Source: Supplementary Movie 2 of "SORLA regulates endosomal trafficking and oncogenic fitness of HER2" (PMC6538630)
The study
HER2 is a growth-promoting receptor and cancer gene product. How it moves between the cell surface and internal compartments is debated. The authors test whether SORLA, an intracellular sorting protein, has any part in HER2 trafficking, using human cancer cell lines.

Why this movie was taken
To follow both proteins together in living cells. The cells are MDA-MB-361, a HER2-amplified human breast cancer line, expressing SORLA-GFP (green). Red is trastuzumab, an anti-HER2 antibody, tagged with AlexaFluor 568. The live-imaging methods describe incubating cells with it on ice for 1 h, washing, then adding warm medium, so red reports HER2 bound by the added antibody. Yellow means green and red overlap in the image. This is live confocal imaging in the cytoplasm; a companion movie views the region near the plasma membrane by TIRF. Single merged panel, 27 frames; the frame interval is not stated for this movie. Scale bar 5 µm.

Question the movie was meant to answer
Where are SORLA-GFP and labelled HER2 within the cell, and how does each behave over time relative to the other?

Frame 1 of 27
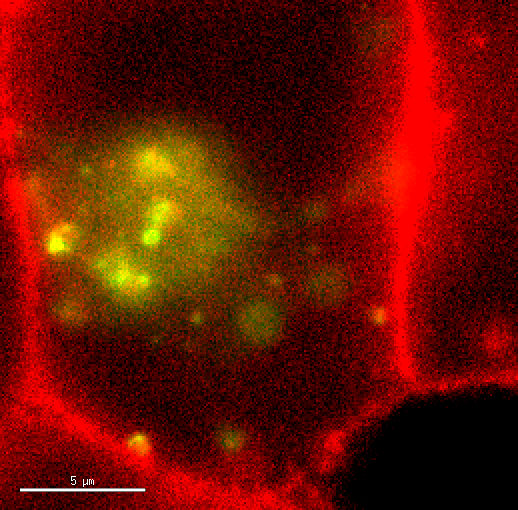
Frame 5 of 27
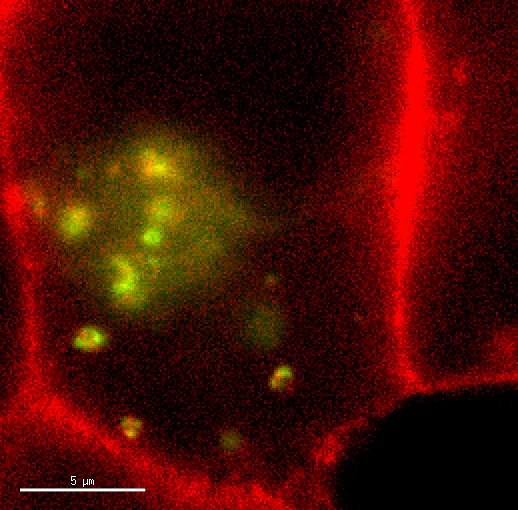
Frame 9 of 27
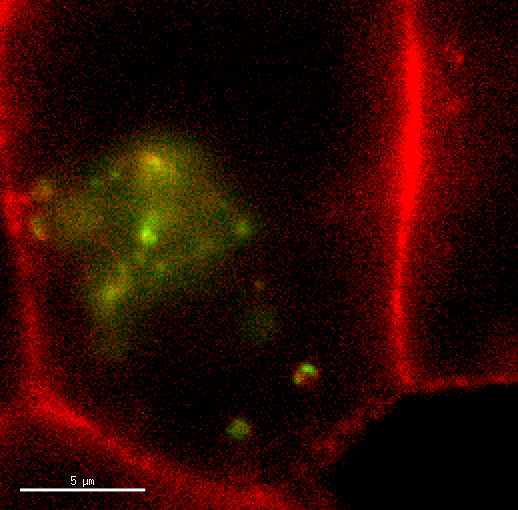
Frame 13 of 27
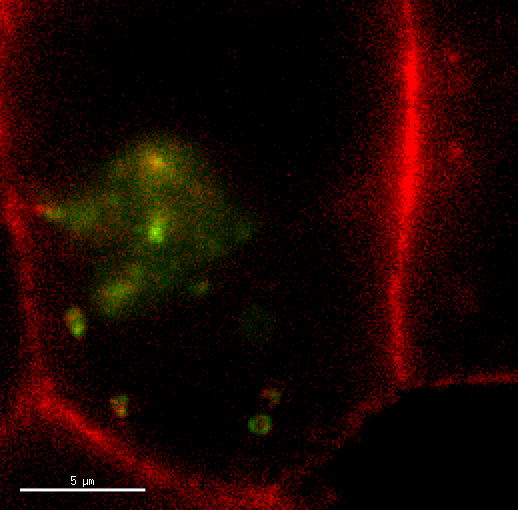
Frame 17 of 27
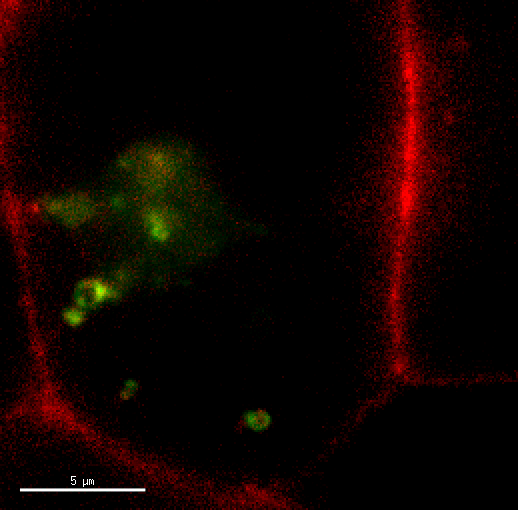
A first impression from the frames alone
A short-lived SORLA patch at the HER2-rich junction, at the end of a file of SORLA structures. Seen: in frames 1-3 the file of faint SORLA structures runs from the cluster tip to the junction, and where it arrives the HER2 signal bulges inward with a SORLA-GFP contribution that the rest of the junction lacks. The patch is clearest in frames 1-2, weak by frame 4 and hardly detectable afterwards. The noted bleaching of about 12-13% per frame would leave well over half the signal at frame 4, so bleaching alone seems too slow. Known: SORLA can visit the cell surface. Inference: this could be SORLA cargo delivered to, or collected from, a local membrane site; movement out of focus is the main alternative. The notes describe the file but not the SORLA signal where it meets the junction.

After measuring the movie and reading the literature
Faint SORLA haze beside one cell junction
In one cell, a faint broad cloud of the sorting protein SORLA lies against the inner side of a HER2-rich border for about four frames, then thins to one or two almost motionless specks while the HER2 bulge stays, with no sign that cargo was delivered there.

The tests that would settle this, a z-stack and a reporter of SORLA at the surface, cannot be run here. What follows rests on one fading patch at one junction of one cell.

The signal is real. In the green channel a soft SORLA cloud a little over 2 µm wide sits inside the right-hand junction at the end of a beaded strand from the cluster. HER2 leakage does not explain it: equally saturated junction pixels above and below hold almost no green, while those at the patch hold 10-12 units in frame 1.

Much of the description needs correcting. The patch is as bright in frame 3 as in frame 1, falls over frames 3-5 and leaves specks to about frame 12. A second SORLA patch lies at the top of the same junction. The HER2 bulge does not come and go with SORLA: its excess is 37 units in frame 1 and still 34 in frame 10. Red does step down as the green falls, but so does a control strip nearby.

Was the loss faster than bleaching? Faint signal is clipped to black in this file, so dim objects vanish early. A still SORLA blob, fitted with that offset, predicts the top patch but leaves the main patch too bright in frame 3 and too dim in frames 5-6 whichever offset is used. Some material probably moved. The size of the deficit is nevertheless ordinary among 138 faint tiles of this cell, which speaks against a special event.

Delivery along the strand was tested. Its clearest punctum stays in one place from frame 2 to frame 11, and no carrier was tracked into or out of the junction. Fast carriers between frames could be missed.

The best explanation is a group of mostly defocused carriers beside or under a sloping junction. The cloud is four to six times wider than the speck it leaves, and HER2 haze is broad on both sides of the ridge. Many close carriers in focus would look similar, and the strand ending at the patch is not explained by defocus. I put this at 0.6 and membrane exchange at 0.2.

The paper already reports short-lived SORLA-HER2 structures near the membrane and SORLA-dependent recycling. The one figure of this experiment is cropped to the lower part and does not mark the patch. Later work places SORLA-HER2 complexes mainly in Rab4 compartments. What is left as new is a single unreplicated location.

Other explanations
1. Docking, delivery to, or collection from this membrane site (about 0.2). For: the file ends there; part of the fall exceeds bleaching; HER2 and SORLA overlap in projection. Against: no moving carrier tracked along the file, and its clearest punctum stands still in frames 2-11; junction HER2 neither gains nor loses specifically as SORLA falls. Coarse sampling means fast carriers could be missed.
2. SORLA in the plasma membrane itself (about 0.07). For: overlap with the ridge in frame 1. Against: the cloud extends about 2 µm into the cell and does not follow the membrane line.
3. Bleaching and black clipping alone (about 0.12). For: explains the top patch and much of the later loss; the patch residual lies inside the scatter of other faint tiles. Against: frame-3 excess and frame 5-6 deficit for every offset tried.
4. Channel crosstalk (about 0.01). Against: green is near zero in equally red pixels elsewhere on this junction. GFP into red is at most about 0.5 per green unit at a still blob, too little for a 37-56 unit bulge that outlasts the green.

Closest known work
Nearest: PMC6538630 (opened, source): same cells and labels; SORLA/HER2 structures near the basal membrane, SORLA-dependent HER2 recycling. Left as new: only that one such cloud sits at a lateral junction for a few frames. PMC7892347 (opened): SorLA-HER2/HER3 complexes mainly intracellular, in Rab4-positive compartments; no junctional delivery in passages read. PMC8732349 (opened): SorLA described as cycling continuously between Golgi and cell surface. PMC3747043 (abstract only): SORLA moves TrkB between synaptic membranes and soma. Searches found no report of SORLA carriers gathering at a cell-cell junction; the searches cover titles and abstracts only.

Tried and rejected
HER2 bleed-through as source of green: rejected. Drift: below 0.6 px through frame 6, 2-3 px by frames 8-10. Transient HER2 bulge: rejected. HER2 leaving with SORLA at frame 4-5: rejected, control falls equally. Rest of the junction lacking SORLA: rejected. Directed transport along the file: looked for, none tracked. Black offset from frame-to-frame regression: unstable, replaced by still-blob fits over a range of offsets. Survey of other borders: lower-left and bottom borders mostly near zero green (0-8); the left border is next to the bright cluster and cannot be scored as a separate patch. Pooled bottom-junction green in a check includes the scale bar and is not used. TIRF lifetimes come from loose nearest-neighbour linking and are not used as evidence.

